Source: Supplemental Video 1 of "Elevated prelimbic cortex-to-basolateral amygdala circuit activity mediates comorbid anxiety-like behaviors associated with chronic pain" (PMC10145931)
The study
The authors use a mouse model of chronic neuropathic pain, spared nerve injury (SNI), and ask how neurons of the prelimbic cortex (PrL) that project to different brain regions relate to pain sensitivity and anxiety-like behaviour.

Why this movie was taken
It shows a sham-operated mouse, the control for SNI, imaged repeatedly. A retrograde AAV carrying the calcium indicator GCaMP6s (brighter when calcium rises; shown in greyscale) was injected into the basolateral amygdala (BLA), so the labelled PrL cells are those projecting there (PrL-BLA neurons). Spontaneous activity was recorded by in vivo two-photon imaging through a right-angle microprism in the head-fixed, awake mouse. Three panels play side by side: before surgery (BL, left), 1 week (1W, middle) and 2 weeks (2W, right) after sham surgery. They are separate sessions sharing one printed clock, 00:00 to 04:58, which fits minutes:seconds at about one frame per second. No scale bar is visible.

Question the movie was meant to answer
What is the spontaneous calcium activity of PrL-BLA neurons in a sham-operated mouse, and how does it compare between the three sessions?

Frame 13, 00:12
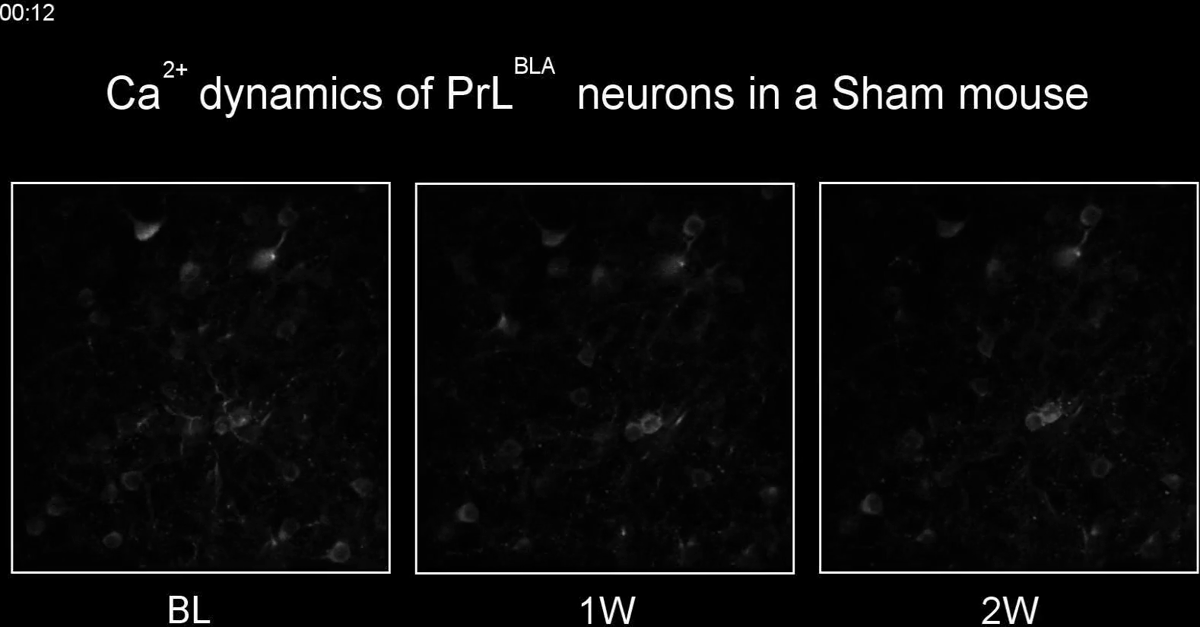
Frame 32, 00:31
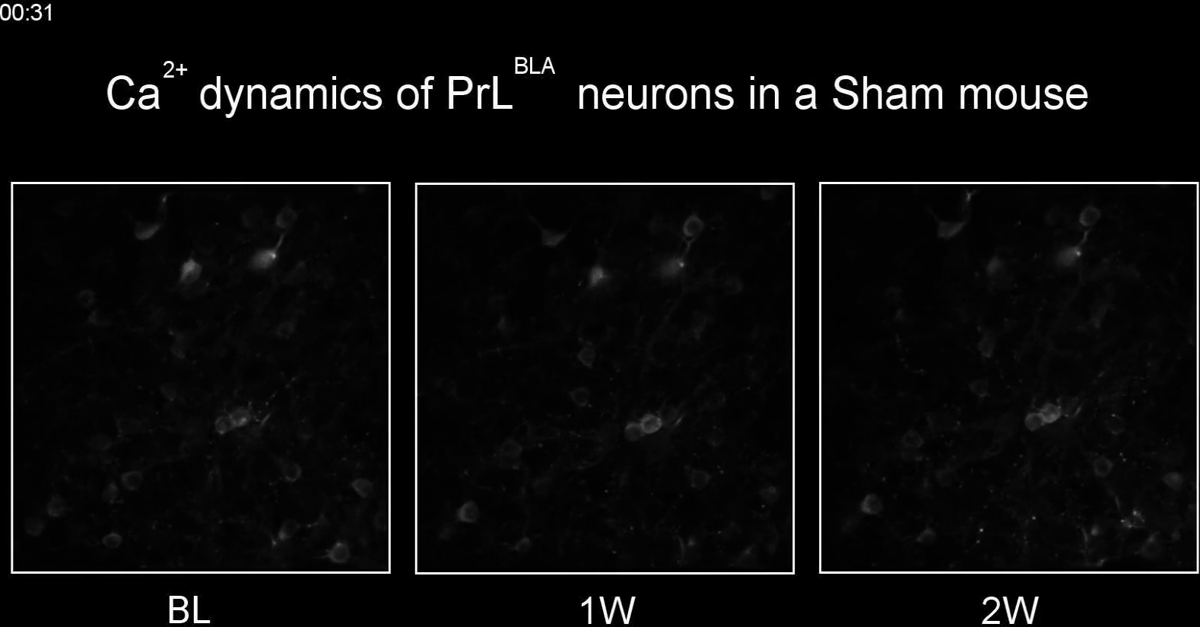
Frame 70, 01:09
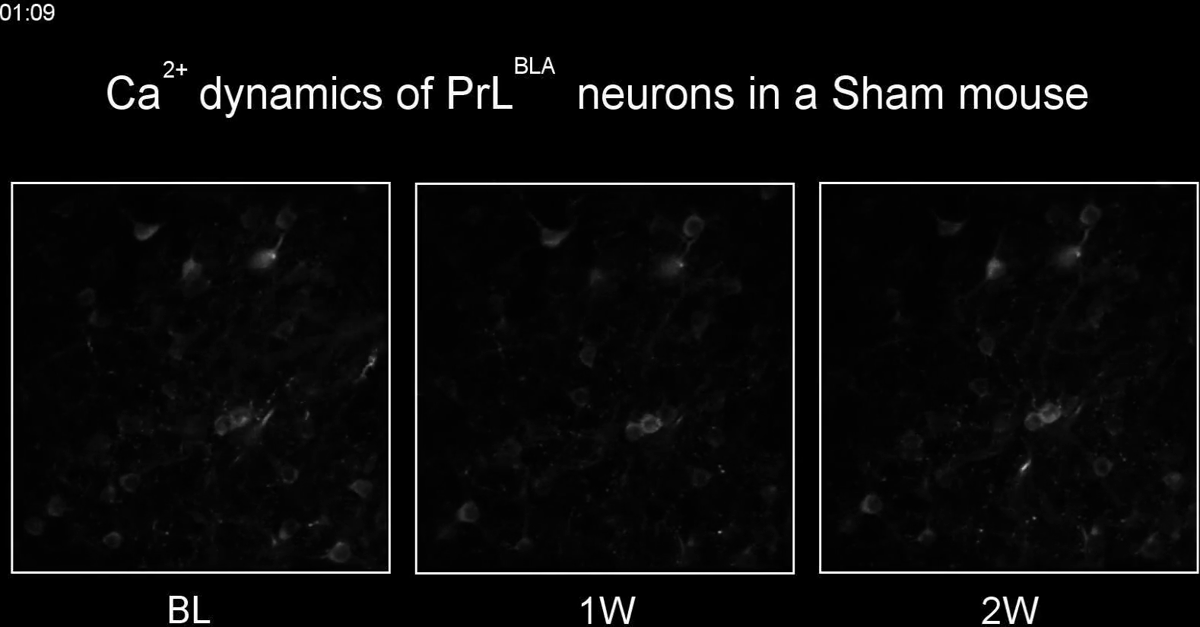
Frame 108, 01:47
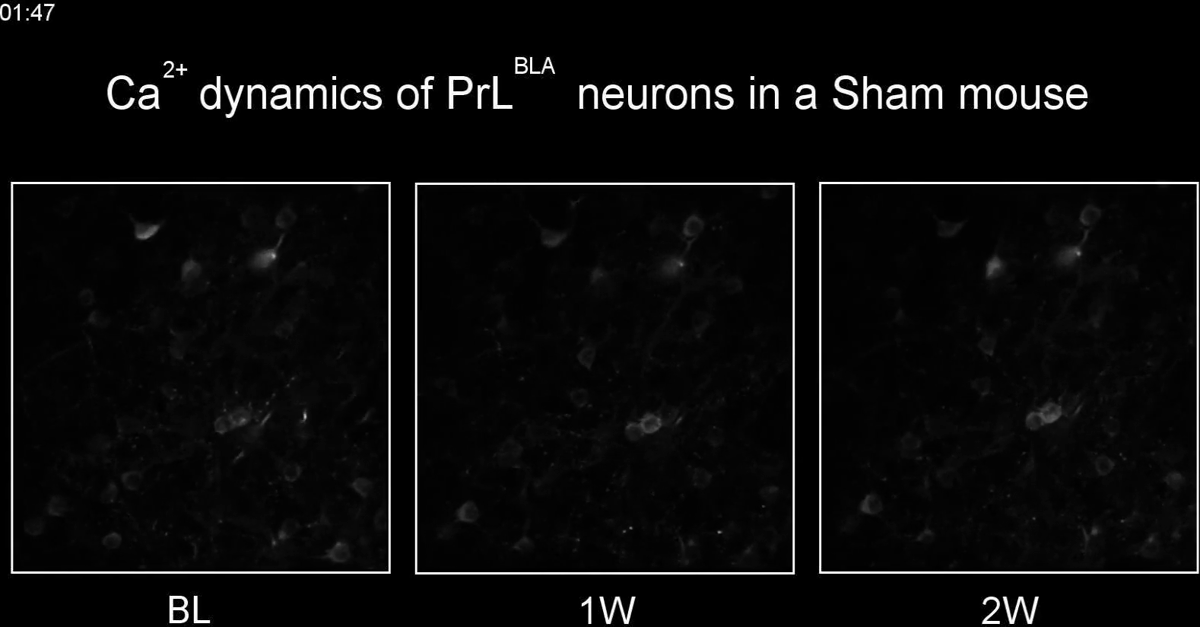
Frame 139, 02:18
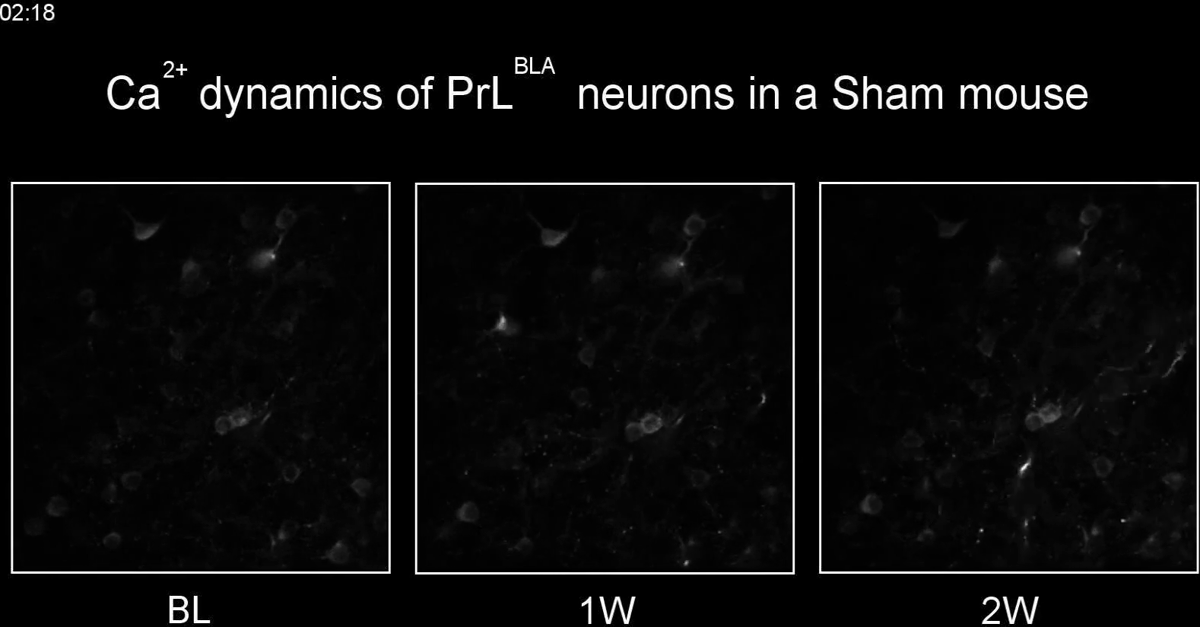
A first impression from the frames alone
A possible recurring ensemble within activity that looks asynchronous at 1 week. Seen: in the sampled 1-week frames the same scattered structures repeatedly light together. At 00:17 (frame 18) the upper-edge soma, left-hand soma, process beside the cluster, right-edge neurite and lower-right soma are all lit. At 02:16 (frame 137) the upper-edge soma, left-hand soma, right-edge neurite and, more weakly, the cluster-side process are lit. At 03:29-03:32 (frames 210-213) the upper-edge and left-hand somata are followed by the cluster-side process and right-edge neurite. At 04:40 (frame 281) the upper-edge and left-hand somata are lit with a faint right-edge neurite. Counterexamples exist: at 00:00 and 01:59 the upper-edge soma is bright without the left-hand soma. Established: cortical neurons sharing input can form repeating co-active groups. Inference: the notes' reading of mostly asynchronous firing may hide a small subnetwork, possibly sharing input or arousal drive.

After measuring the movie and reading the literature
Prefrontal cells share brief bouts of activity
In one control mouse, five brain-cell structures lit together more often than chance one week after sham surgery, but mainly in bouts when the background also brightened, and outside the moments that suggested them they were no more linked than random sets of five.

The reader saw the same few structures lighting together one week after sham surgery and suggested a small subnetwork, possibly sharing input or arousal drive. What cannot be tested comes first: no behaviour was recorded, so the cause is unknown, and the test that the subnetwork needs, holding out the frames that suggested it, came out against it.

The coincidences are real. Mean pairwise correlation of the five is 0.207 against a time-shift limit of 0.053, and four frames have at least four active where 0.19 are expected. Motion is at most 0.2 px, and most reference structures barely change. But membership is loose. All four of those frames fall in one bout, frames 13-22; the lower-right soma joins in one of four windows; and the 'neurite' is at least two pieces that often fire apart.

All five structures follow dark background at least 45 px away. Removing it lowers their correlation to 0.037, while the same background shifted in time leaves 0.204. Shared bouts therefore explain most of the group. They are not field-wide: 9, 15, 6 and 8 of 69 other structures join in the four bouts, none beyond the 95th percentile of shifted windows, and background is unusually high only in the first two. The last two windows may be ordinary coincidences.

With the reader's windows removed, the five still correlate at 0.125 (p=0.0015), but 22% of random sets of five do as well. After a background refit 0.071 remains (p=0.011), and without the cluster-side process or the lower-right soma it is 0.01 or less. No held-out frame has four members active. Two results favour the subnetwork: regressing out other structures leaves 0.177, and in all frames the five beat 99.6% of random sets; the second is inflated by how they were chosen. The group is absent at baseline and marginal at two weeks, and a lag of the upper soma behind the left one is confined to one week.

Distant structures co-fluctuate in 12 of 12 panels, but background removes this fully only in this movie's three; it persists in 7 of 9 others. I make no claim about those.

The paper reports per-cell totals. Supplemental Figure 2E seems to plot two of these cells, with nearly aligned one-week peaks, unremarked and matched only by eye. Co-active groups in spontaneous activity, some seen in one session only, are known in visual cortex. This is an ordinary example, in one mouse at 1 Hz.

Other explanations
1. Small specific subnetwork (about 6%). FOR: all-frame excess over random sets; held-out r 0.125, p=0.0015. AGAINST: held out, 22-25% of random fives match it, and what survives the background fit is the C-R pair, driven by a few frames near 165 and 177; 0 held-out frames with >=4; no clear repeat in 2 of 2 other sessions. 
2. One large bout (frames 13-22) plus coincidences in the other three windows (about 10%). FOR: all >=4 frames lie there; bouts 3-4 have ordinary background. AGAINST: dropping frames 4-25 leaves r=0.183, and dropping 128-143 too leaves 0.159. 
3. U following L by 1-2 s (about 4% as a stable property). FOR: 0.51 at +1 s against 0.31 at zero; held-out maximum 0.31, limit 0.23. AGAINST: absent at 2W; at BL the sign is opposite (U leads, 0.27, below its 0.28 limit). Slower decay in U could mimic it. 
4. Parts of one cell (about 3%). C and N light together in frames 18, 131, 137, 213, but C-N r=0.07-0.09 and frame 16 has C without N. U, L, R are separate somata. 
5. Motion, focus, gain (about 2%); BL shifts reach 0.8 px, 1W only 0.2.

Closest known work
Nearest opened: PMC8376248, layer 2/3 visual cortex, awake mice. Same: co-active groups in spontaneous activity tested by circular shifts and followed over weeks; about half stable, the rest in one session only. Differs: visual cortex, 81 ms bins, six mice, unsupervised detection. Left as new here: only that above-chance co-activity also occurs in amygdala-labelled prelimbic cells of one mouse. 
PMC9512619 (opened): up to 47% of excitatory visual-cortex neurons co-active with spontaneous fidgets. Same: brief movement can recruit many cells. Differs: visual cortex, behaviour filmed. 
PMC5643091 (opened): prelimbic two-photon imaging around reward; the passages read have no spontaneous synchrony. 
PMC12102176 (opened): mPFC imaging; no matching analysis in the passages read. 
PMC10238096, PMC8853659, PMC8277349 (abstracts only): arousal-linked activity and prefrontal response groups.

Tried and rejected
'Field-wide' bouts, my first wording: rejected after counting recruited structures. Correlation masks spilled and were replaced by discs. The automatic raster counts pieces of one cell more than once. Whole-panel regression includes the targets. The BL mapping had a 4.8 px residual, so hand-placed positions were used. Held-out residual with the background fitted on all frames (0.120) was replaced by a refit (0.071). The U-after-L lag did not repeat.

